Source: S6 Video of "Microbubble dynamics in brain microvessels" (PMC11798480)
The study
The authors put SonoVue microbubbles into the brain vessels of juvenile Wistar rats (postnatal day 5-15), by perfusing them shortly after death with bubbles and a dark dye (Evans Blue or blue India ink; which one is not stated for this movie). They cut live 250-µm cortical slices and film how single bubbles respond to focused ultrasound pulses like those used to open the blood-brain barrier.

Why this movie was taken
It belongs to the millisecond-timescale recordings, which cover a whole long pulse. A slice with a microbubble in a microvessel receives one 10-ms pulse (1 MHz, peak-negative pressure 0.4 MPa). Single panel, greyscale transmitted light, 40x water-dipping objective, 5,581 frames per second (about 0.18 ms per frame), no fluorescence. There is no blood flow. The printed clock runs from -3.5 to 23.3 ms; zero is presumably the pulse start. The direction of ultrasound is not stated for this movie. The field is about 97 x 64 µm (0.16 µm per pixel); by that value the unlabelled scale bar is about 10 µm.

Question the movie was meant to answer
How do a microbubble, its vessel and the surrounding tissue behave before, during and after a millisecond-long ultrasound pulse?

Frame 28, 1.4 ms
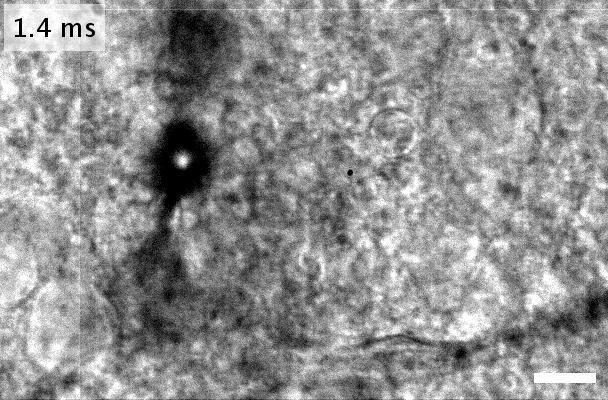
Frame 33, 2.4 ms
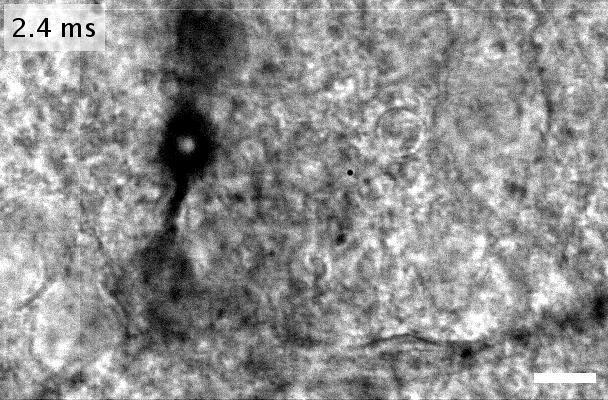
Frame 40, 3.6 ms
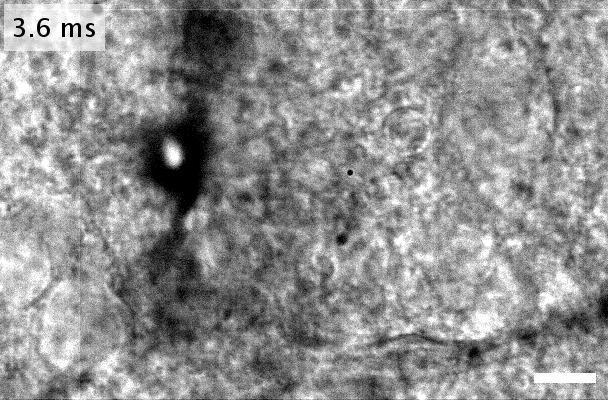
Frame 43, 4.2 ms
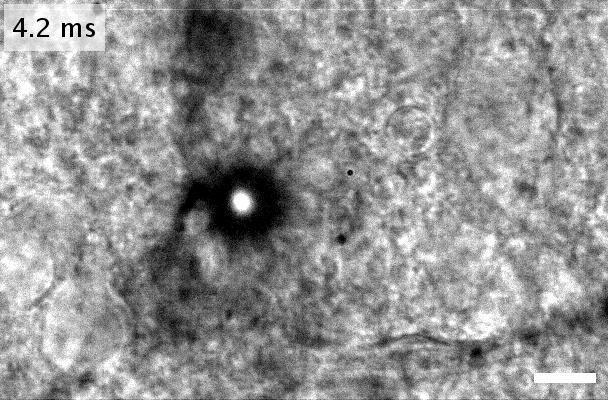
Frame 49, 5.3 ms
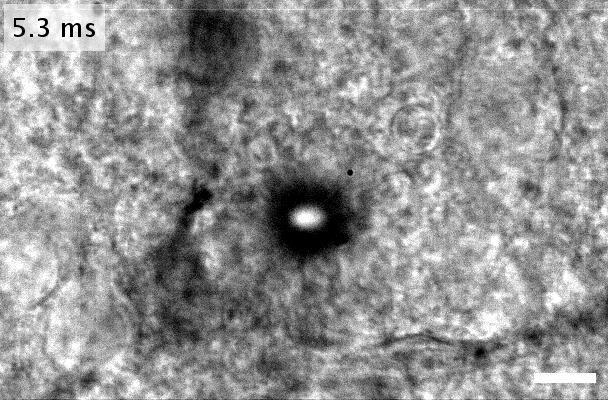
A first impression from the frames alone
The bubble pushes against the slice's drift just before it shoots out on the opposite side. Seen: after riding with the slice, the bubble moves nearly 4 µm against the tissue drift by 3.6 ms, its bright centre grows and lengthens, and it then crosses the vessel line and leaves at the fastest speed in the movie. Known: primary radiation force follows the sound and cannot alone reverse direction under steady drive. Inference: this could be a slingshot from a stretched wall, a non-spherical or surface-mode oscillation, secondary radiation force from the wall or another unseen bubble, or a standing-wave component. The delay of nearly 4 ms also suggests cumulative wall fatigue.

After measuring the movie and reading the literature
Bubble swings backwards before bursting from brain capillary
In this one recording, about 3 ms into the ultrasound pulse, the bubble swings roughly 4 µm out of its capillary's line against the drift of the tissue, and in the next 0.18 ms it shoots diagonally back and escapes on the other side; why is not known.

The bubble really does go backwards before it escapes, in this one event (1 of 1). What that means is untested: it would need megahertz imaging of this interval, a reversed transducer and more filmed escapes.

The tissue drifts right throughout this part of the pulse, and until 2.95 ms (frame 37) the bubble rides with it to within about 0.85 µm. Over three frames it then moves left by 3.6 µm in the image and 4.0 µm relative to tissue. Both edges of its dark rim shift and the dark vessel column appears on its right, so this is hard to blame on focus or refraction. Its bright core grows and lengthens, but it keeps growing long after escape, so growth does not mark the reversal.

One frame later the bubble is 8.9 µm away, down and to the right: 49.8 mm/s averaged over the frame, against at most 19.9 mm/s in later steps. It emerges about 6 µm lower along the vessel, near the level of its pre-pulse seat, not straight across. Tissue on the left may have been pushed out by 0.3 µm at frames 39-40 (weak match); afterwards it sits 0.6 µm to the right, partly persisting.

I favour an erratic excursion of a confined bubble followed by ordinary expulsion along the beam. A slingshot may help in the first frame but cannot supply over 40 µm of further travel. Jetting, a resonance-dependent standing-wave force and an unseen neighbour cannot be decided when each frame averages about 174 cycles.

Other movies help only partly. In S7, the only other escape supplied, the core lies 3-5 µm to the upper left at 31.2-32.0 µs, then crosses and leaves lower right, and the authors' outline shows that wall bulged. But it was already about 2 µm off earlier, and the noisy track shows similar values from 20 µs. In S4 a bubble runs 8.6 µm upstream without immediate escape, so reversal does not predict escape. S5 and S8 showed no swing by eye. Sound direction is inferred for S6 and S7.

The source never describes the reversal and attributes escape to the primary radiation force, yet Fig 5B prints this moment and Fig 3 and the text report erratic motion and speeds near 50 mm/s. In chick membrane, sideways exits already led others to doubt that radiation force dominates (PMC10945333). This is a new case of a known kind. What is left as new is an ordering, upstream excursion then downstream escape, in 2 of 2 supplied videos out of 21 counted escapes.

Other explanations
1. Elastic slingshot of the stretched wall as the main driver, about 10%. For: tissue on the left flips from about -0.3 (unreliable) to +0.3 µm in one frame. Against: the outward strain is small; bubbles indenting gels return over 1-2 ms (PMC7605868; different material); recoil cannot supply over 40 µm of further travel. A contribution to the first frame is not excluded.
2. Jetting or migration away from the pushed wall, about 10%. Plausible from established bubble physics; no jet can be seen at 5,581 fps. The exit about 6 µm lower along the vessel does not fit a path normal to the wall.
3. Standing-wave component whose sign flips as the bubble passes resonance, about 7%. The wavelength (about 1.5 mm) is far greater than 4 µm, so position alone cannot flip the force; a size change could. Chamber has mylar windows front and back. Not measured.
4. Secondary radiation force from an unseen bubble, about 8%. The authors admit bubbles may lie out of focus. The dark disc at the top rides with the tissue with match 0.97-0.99 (rows printed to f51), so it is not an obvious active bubble; one outside the field is untested.
5. Depth change or refraction mimicking the shift, about 5%. The brightness jump at f37 could be a depth change, but both rim edges move 3-4 µm and the vessel appears on the other side.
6. Coalescence causing the growth: not supported. Final diameter 5.0-5.1 µm is below the 6.1 µm listed for the single 0.4-MPa escape; gas loss could hide a merger.
7. Wall fatigue explaining the 3-ms delay: not testable with one bubble.

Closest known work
Nearest: PMC11798480 (opened; the source). Same: erratic and upstream motion (Fig 3), the displaced bubble itself (Fig 5B), distended upstream wall (Fig 5C). Left as new: only the statement that an upstream excursion comes immediately before downstream escape, 2 of 2 supplied videos.
PMC10945333 (opened in part; chick membrane, 1 MHz, 5 ms): bubbles often leave sideways and the authors argue primary radiation force is not dominant. The passages read say the exit process could not be resolved in time; no reversal described there.
PMC7605868 (opened in part; gel channels, 1 MHz, 10 ms): bubble pushes into a soft wall and returns over 1-2 ms after the pulse; no upstream step in the passages read.
PMC6863384 (abstract only; 200 kHz): jetting with sudden intermittent translation in a 500-µm tube.
PMC13090523 (abstract opening only): shape instability and translation in confined tubes of 600-800 µm; not tissue.

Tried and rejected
Tissue drift as the cause: rejected, the bubble moves opposite to tracked tissue. Refraction or depth alone: unlikely, both rim edges move. Active second bubble at the top of the vessel: no sign. Puncture of the left wall: no lasting dark material there, though leakage without flow may be invisible. Net gas gain by coalescence: not seen. First dark-blob tracker merged bubble with vessel and was not used for positions. First S7 centroid tracker was noisy and was replaced by bright-core tracking, which still mislocks in some frames. S5 and S8 were not tracked. Seven literature searches, with abstracts and selected passages only; absence of a report is weak evidence.

